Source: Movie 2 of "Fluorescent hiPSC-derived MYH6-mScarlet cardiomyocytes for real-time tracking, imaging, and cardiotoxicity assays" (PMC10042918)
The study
The authors use CRISPR-Cas9 to knock the red fluorescent protein mScarlet into the MYH6 (alpha cardiac myosin heavy chain) locus of a human iPSC line, differentiate the cells into cardiomyocytes, and test uses of the reporter, including live imaging of cells on biomaterials and during drug treatment.

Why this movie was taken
It is part of the drug testing. Living reporter cardiomyocytes are treated with 5 µM doxorubicin, an anthracycline drug; a separate movie shows vehicle control cells. There is one panel and one colour: red is mScarlet, made by cells expressing MYH6, so it marks cardiomyocytes; other cell types are not labelled. Cells were kept at 37 °C with 5% CO2 in an automated imaging incubator (Nikon Biostation CT). The treatment is stated as 120 h; the printed clock reads 0 hours in the first frame and 108 hours in the last usable one. The frame interval is not stated and no scale bar is visible. It is not stated whether this is a 2D or 3D culture.

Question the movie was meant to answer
What happens, if anything, to the mScarlet signal and to the labelled cells over days in doxorubicin, and when and where?

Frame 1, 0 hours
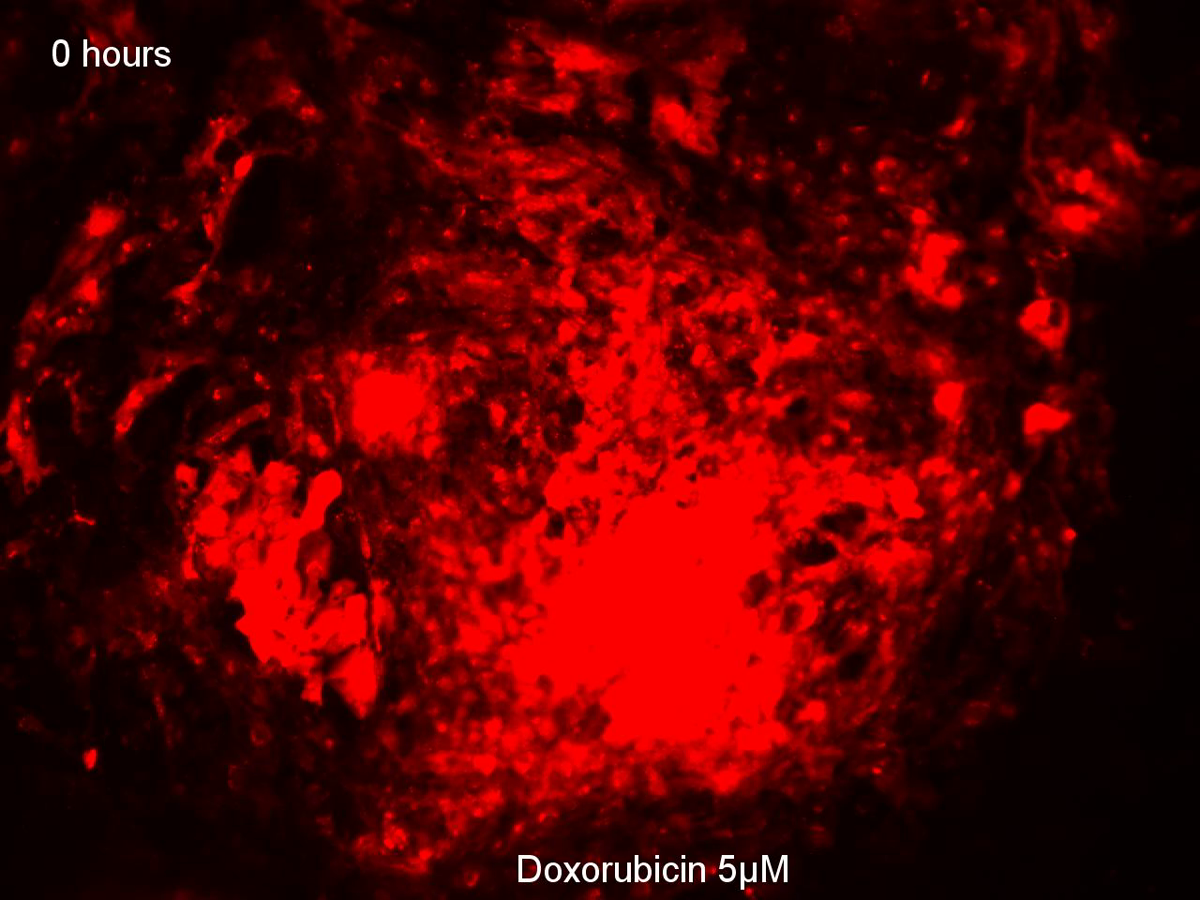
Human iPSC-derived cardiomyocytes make up the labelled part of this culture, and they start doxorubicin as a well-populated, strongly reporting tissue. Each makes mScarlet from the MYH6 locus, which encodes alpha myosin heavy chain, a motor of the sarcomere's thick filaments, so signal requires both an active cardiac gene programme and a cell intact enough to hold the protein. The cardiomyocytes crowd into one large mass, with a lobed cluster and a compact round one beside it. Around these, dimmer cells form a looser meshwork, and elongated cells and strands arc along the periphery. Dark gaps may be empty space or unlabelled non-cardiomyocytes. Brightness probably combines cell stacking with differing expression; the main mass is saturated, so early losses there could go unseen.

In other work, doxorubicin intercalates DNA, traps topoisomerase II, including the beta form of non-dividing cardiomyocytes, and damages mitochondria, impairing transcription and eventually killing cells. The experiment asks whether that injury appears as reporter loss. Fading alone could mean reduced MYH6 expression, though existing mScarlet should persist for a while; rounding, fragmentation or detachment would point more directly to death. At 0 hours most bright cells sit in cohesive clusters, with no clear sign of widespread fragmentation.

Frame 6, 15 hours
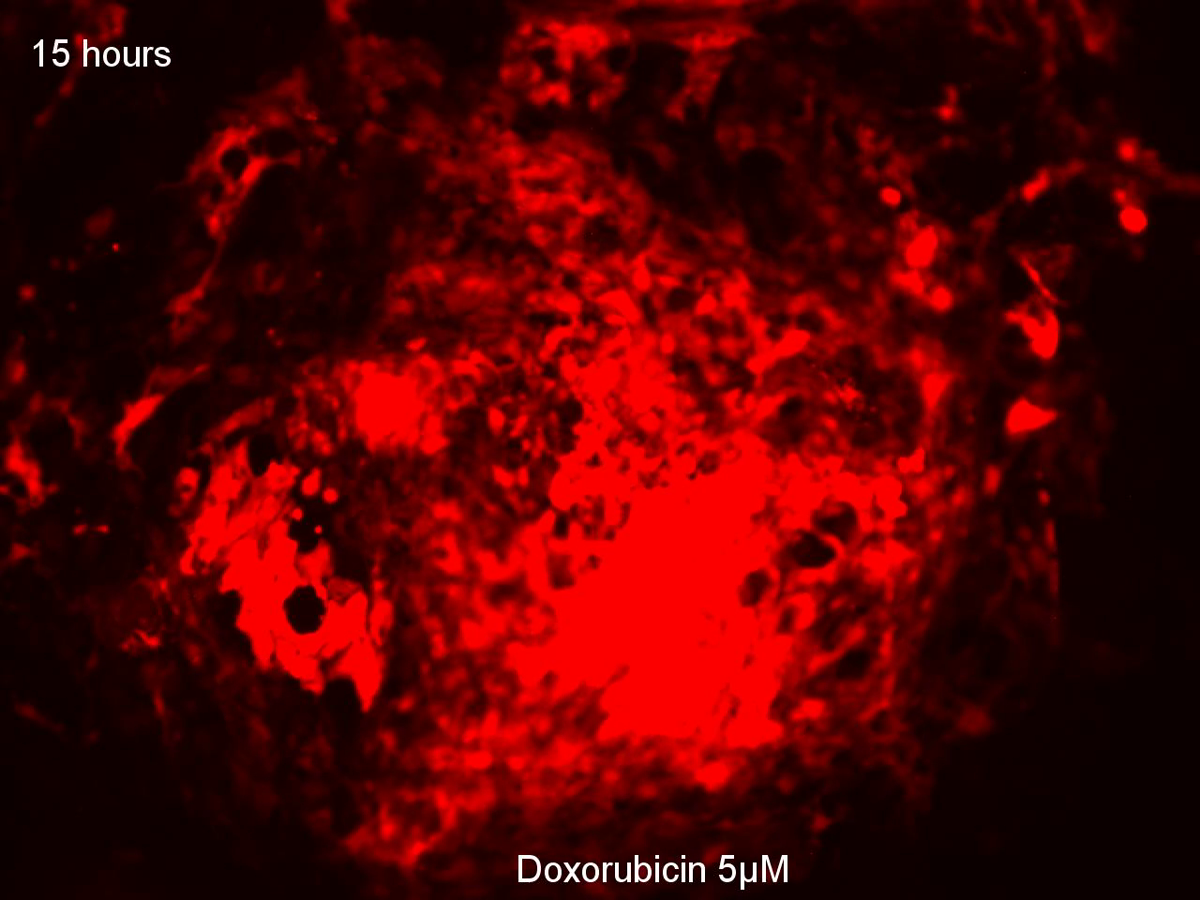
The cardiomyocytes hold together for roughly the first 9 hours, then the sparse cells at the margin begin to break up. By 12 hours, elongated cells along one edge have become separate rounded beads, and by 15 hours most of that signal is gone. Across the culture, a peripheral group breaks up between 12 and 15 hours, leaving a rounded body and thin strands. Such abrupt rounding and fragmentation fits cell death and detachment better than reporter shutdown, which should dim intact cells gradually. The delay probably reflects time for DNA and mitochondrial damage to commit cells to death, though this movie cannot identify the pathway.

The lobed cluster largely persists, but sharp round gaps open in it late, with small round bodies beside them. Cells may have been lost there, or dark debris may cover them. The main mass and compact cluster keep their outlines; saturation could hide modest losses. Marginal cells may have less neighbour support or greater drug exposure.

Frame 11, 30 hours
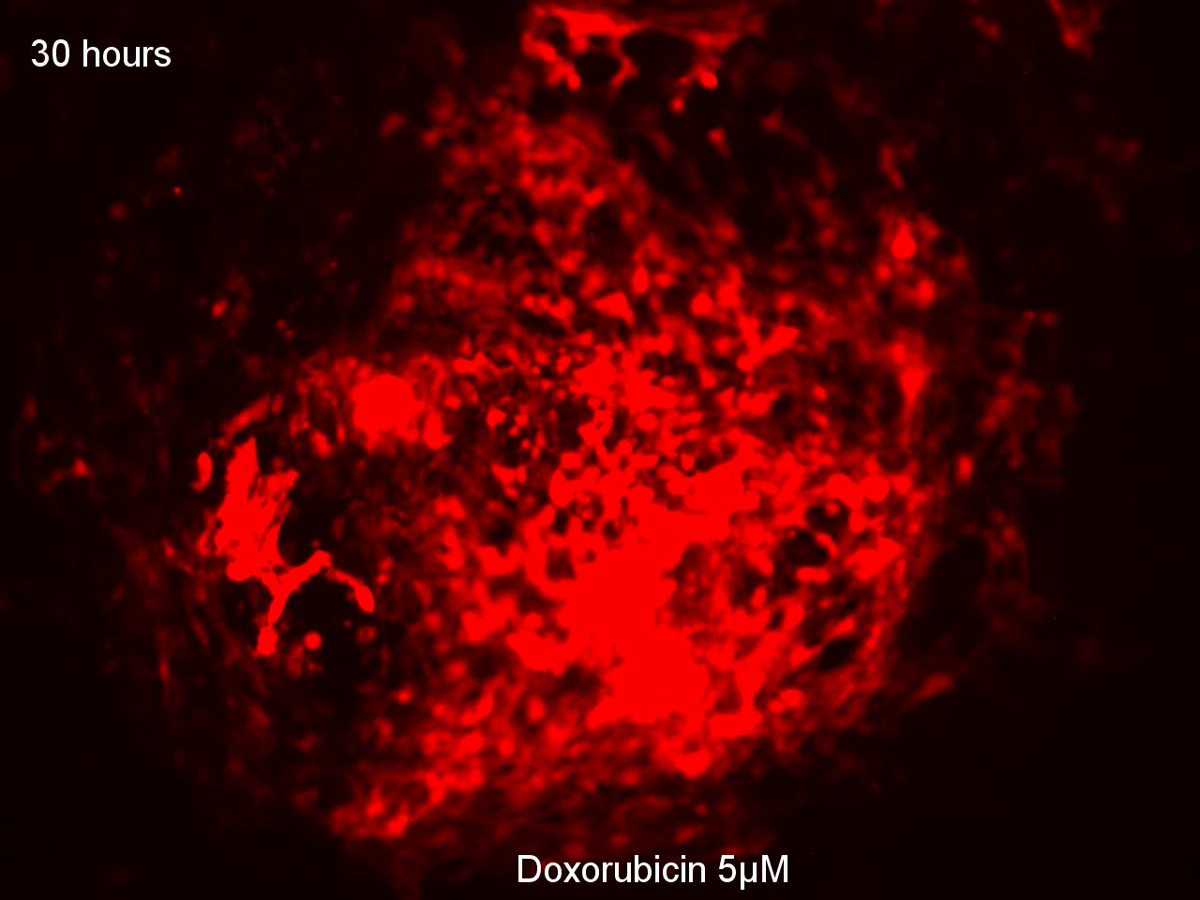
The cardiomyocytes now die asynchronously, and loss spreads from the margin into the clusters. Between 15 and 18 hours the lobed cluster abruptly loses much of its lower half; the survivors form a branched remnant that changes little afterward. Its smooth, concave edges suggest cells still anchored and pulling on one another, so retraction may have helped tear the sheet. Because this breach includes the earlier round gap, real tissue loss now seems likelier than covering debris.

Around the periphery, individual cells keep strong signal for hours, then bead or vanish within about 3 to 6 hours: strands on one flank fragment near 24 hours, and the last bright isolated cells there and on the opposite flank are gone by 30. That staggered timing fits each cell crossing a damage threshold separately.

The main mass erodes more slowly, its saturated core breaking into patches from about 21 hours. Cell loss, thinning or falling mScarlet could each contribute. The compact cluster persists.

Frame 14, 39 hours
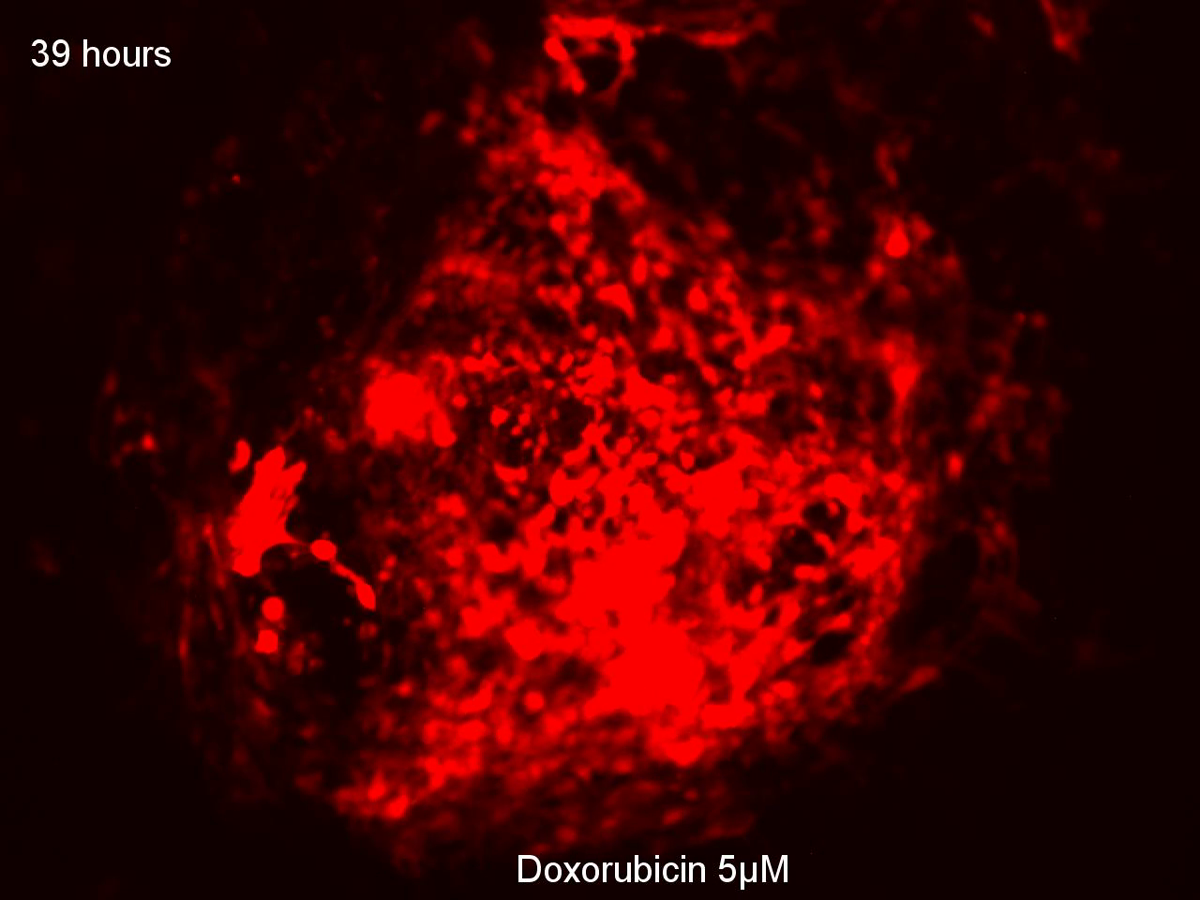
The cardiomyocyte tissue is now losing its connections and pulling inward on one flank while cells keep dying along its edge. The lobed remnant narrows where its branch meets the body by 33 hours. By 36 hours the branch has broken: one arm hangs on by a thin beaded tether, the other has become two rounded bodies, so its earlier stability was only a pause. The strand toward the compact cluster beads by 33 hours and is largely gone by 36.

Over the same hours the remnant, compact cluster and dim flank cells shift toward the main mass, while landmarks inside that mass stay nearly fixed, which argues against stage drift. Probably dying cells release their adhesions and surviving cells' residual tension reels the sheet in. Unlabelled cells could also pull.

The main mass changes less, with slight further opening of its core. Its upper tip brightens by 39 hours, more likely from cells packing together or a focus change than from new MYH6 expression.

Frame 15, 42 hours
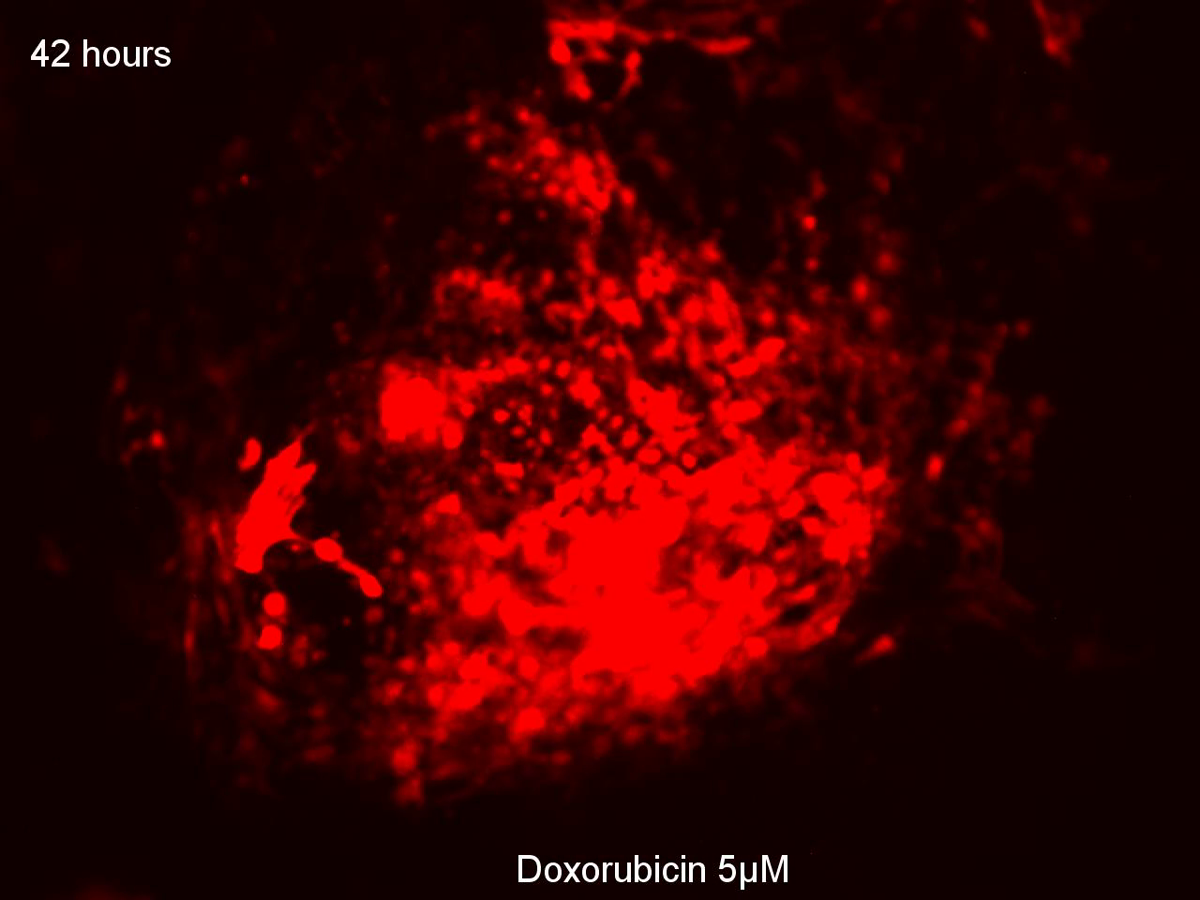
The cardiomyocyte mass abruptly draws together, changing more in these 3 hours than in the previous several. Its lower border and one flank pull inward, the dark holes in that flank narrow, and the separate bright patches of the core merge. Packing and stacking of cells explains this brighter core better than renewed MYH6 expression. Part of the margin has probably lost its grip on the substrate, letting residual tension, from cardiomyocytes or unlabelled cells, gather the sheet. One elongated cell outside the border also shifts inward, its tapered end pointing toward the mass.

The upper half thins instead: dark gaps widen, and many cells there are now separate rounded bodies, consistent with lost junctions and ongoing death. Several bright cells on the far flank dim or disappear, though moving out of focus could contribute. The lobed remnant and compact cluster shift only slightly.

The refilled core means its earlier patchiness cannot be read simply as cell loss.

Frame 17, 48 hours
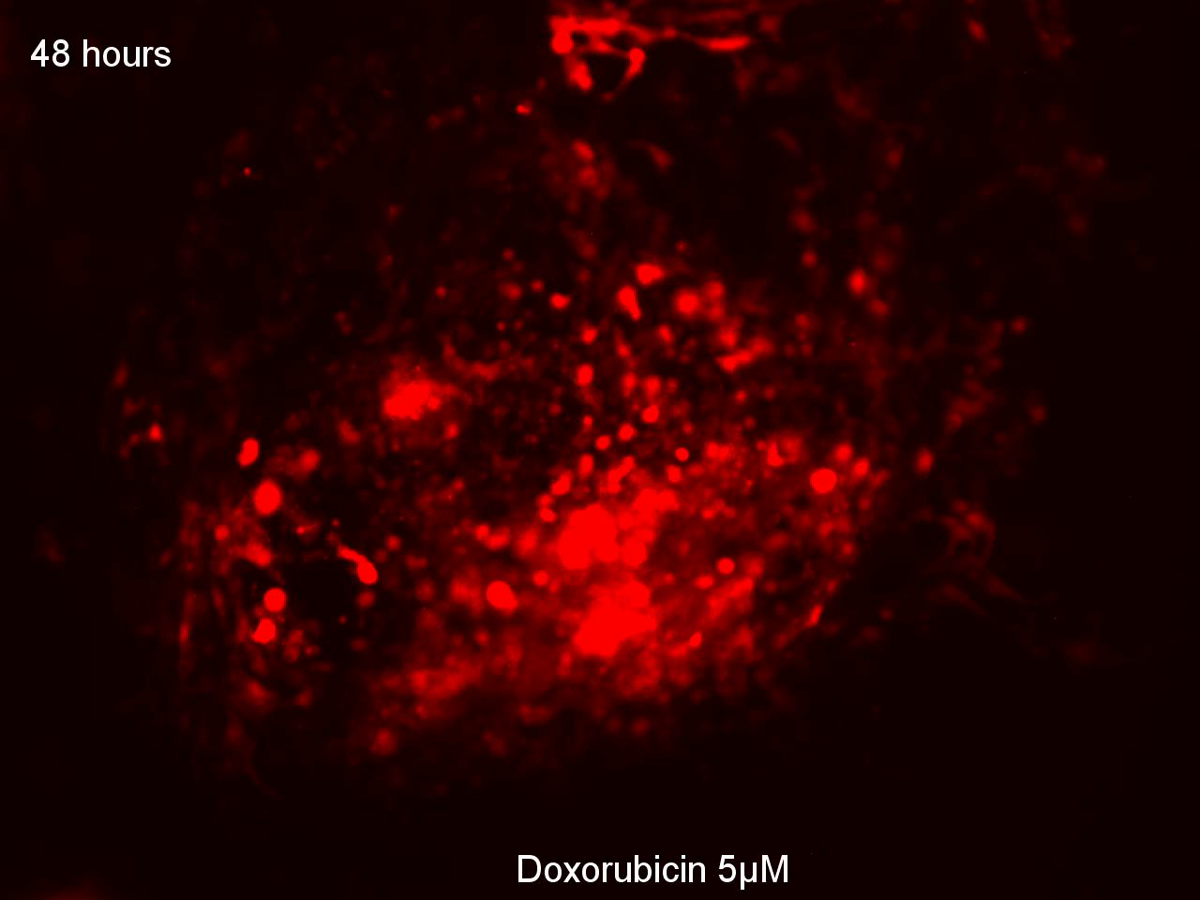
The cardiomyocyte mass now collapses as a reporting tissue, with the draw-together at 42 hours giving way to widespread loss. By 45 hours its upper tip has nearly emptied and signal has dropped across both flanks; by 48 the core has split into two bright clumps amid dim haze and scattered rounded bodies. The lobed remnant, cohesive for a day, breaks into separate pieces by 45 hours and is mostly a few round bodies by 48. The compact cluster, spared until now, shrinks and dims.

mScarlet is generally long-lived, so losses within 3 to 6 hours fit membrane rupture and protein leakage, or detachment, better than MYH6 shutdown. Some haze could be cells lifting out of focus. The strands at the upper border and several isolated round bodies stay bright, arguing against a general imaging drop. Rounded cells that keep signal probably still have intact membranes, but need not be healthy. The earlier compaction may have been a prelude to this failure, as junctions and anchorage gave way.

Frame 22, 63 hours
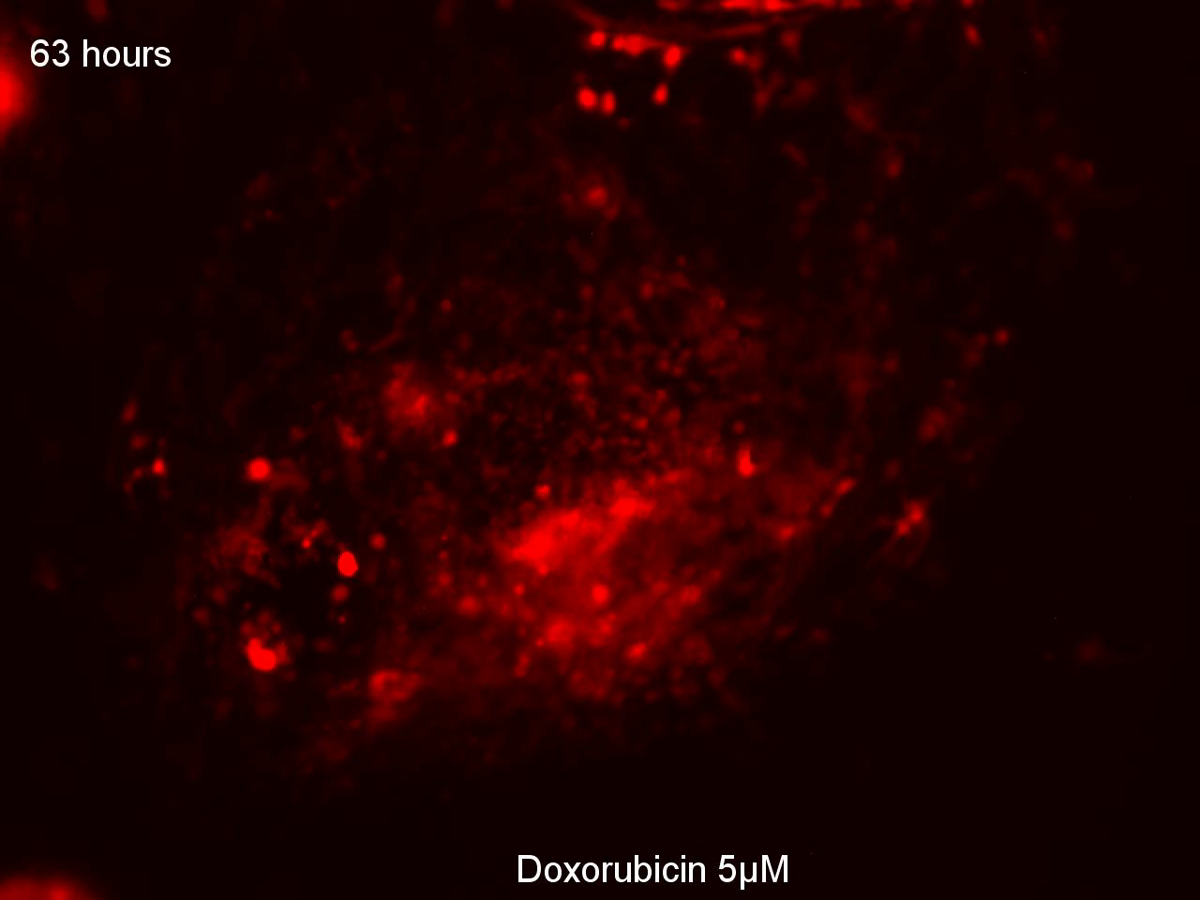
The cardiomyocytes move from abrupt collapse into steady attrition, as the rounded cells that outlasted the sheet lose their reporter one after another. Roughly two thirds of the bright bodies scattered through the upper half of the mass disappear between 48 and 57 hours, leaving faint granular signal. Rounding with retained mScarlet was therefore mostly a short-lived stage before rupture or detachment. The core's two clumps fade into a diffuse streak, fastest until about 57 hours and little changed from 60 to 63, probably because few intact bright cells remain to lose. The residual haze may be dead-cell remnants or out-of-focus cells; doxorubicin's own fluorescence could also contribute.

The longest-lasting strands now fail too. At the upper border the looped cells break into separate beads by 60 hours, and beads and strands together are drawn inward, toward the mass. On one flank, thin strands shorten into a compact piece by 57 hours; on the other, they are largely gone by 60.

The remnant is also being pulled sideways. The core slides by about 3% of the field width toward the side where the lobed cluster stood, while the compact cluster hardly moves, so this is tissue strain and not stage drift. Tension from unlabelled cells or stretched matrix outside the view is a likely source. Blurred bright bodies at the field's edge probably are displaced cell clumps, not recovery.

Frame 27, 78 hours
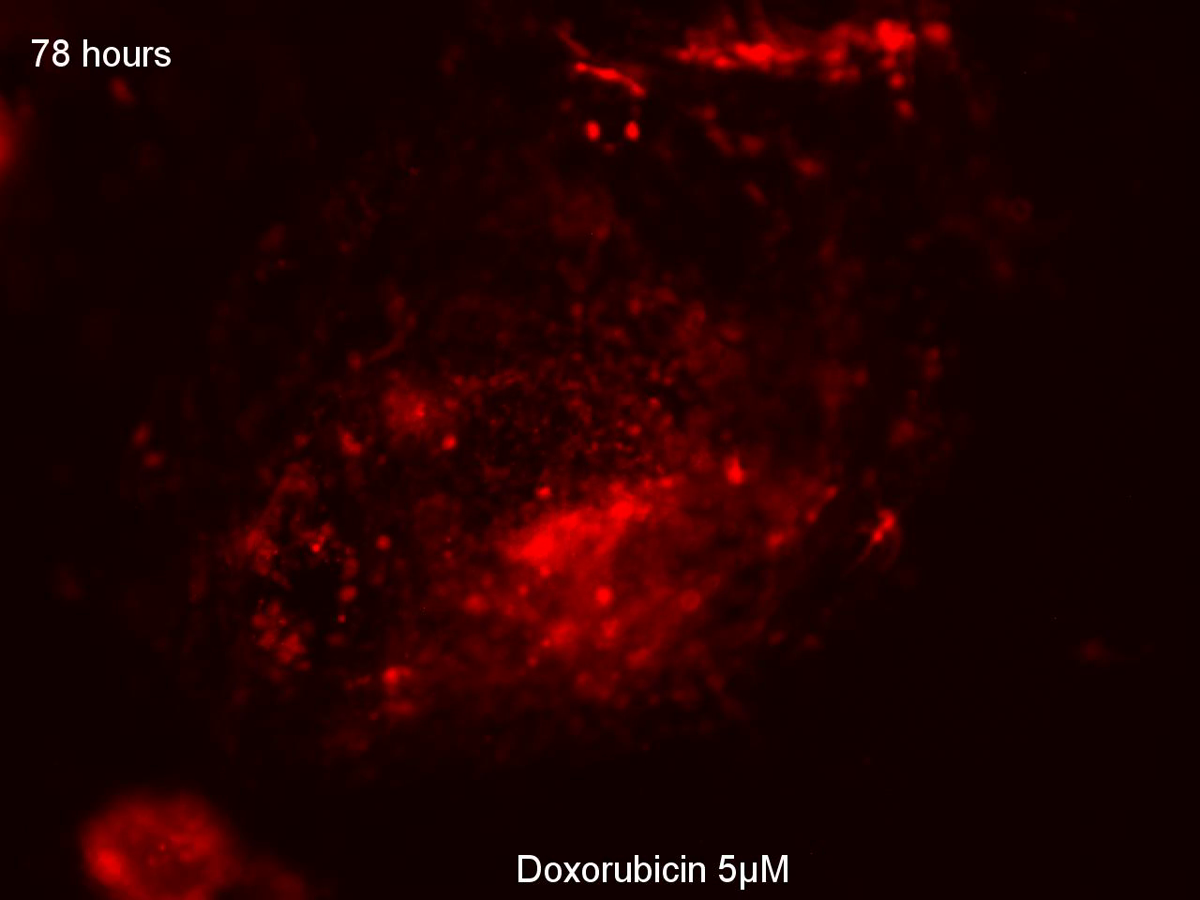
The cardiomyocytes are now mostly spent as a reporting population, and the few compact survivors left where the lobed cluster stood disappear one by one. Of three bright round bodies there, one is gone by 66 hours, the next by 72, and the last between 75 and 78, where only dim granules remain. Each stays bright until an abrupt loss, which again fits rupture or detachment better than declining MYH6 expression. One of three beads at the upper border goes the same way between 72 and 75 hours.

The main mechanical events are two sudden shifts of the dead and dying sheet. Between 69 and 72 hours a bright band of cells slides into view at the upper border, and the adjoining flank is displaced with it. Between 75 and 78 hours the core, which had kept drifting toward the lobed-cluster side, swings back about 2% of the field width, and the lower border moves further still. In the same step a large rounded clump, earlier only a blurred edge at the field's margin, jumps inward with them. The compact cluster and upper border barely move, so the stage did not shift. Tissue outside the view probably lost its anchorage and let stored tension recoil; a disturbance of the dish could have triggered it.

The core dims only slightly through this, so it behaves more like connected residue carried passively than contracting tissue, though quiescent survivors cannot be excluded. The clump is displaced material still fluorescing, not regrowth.

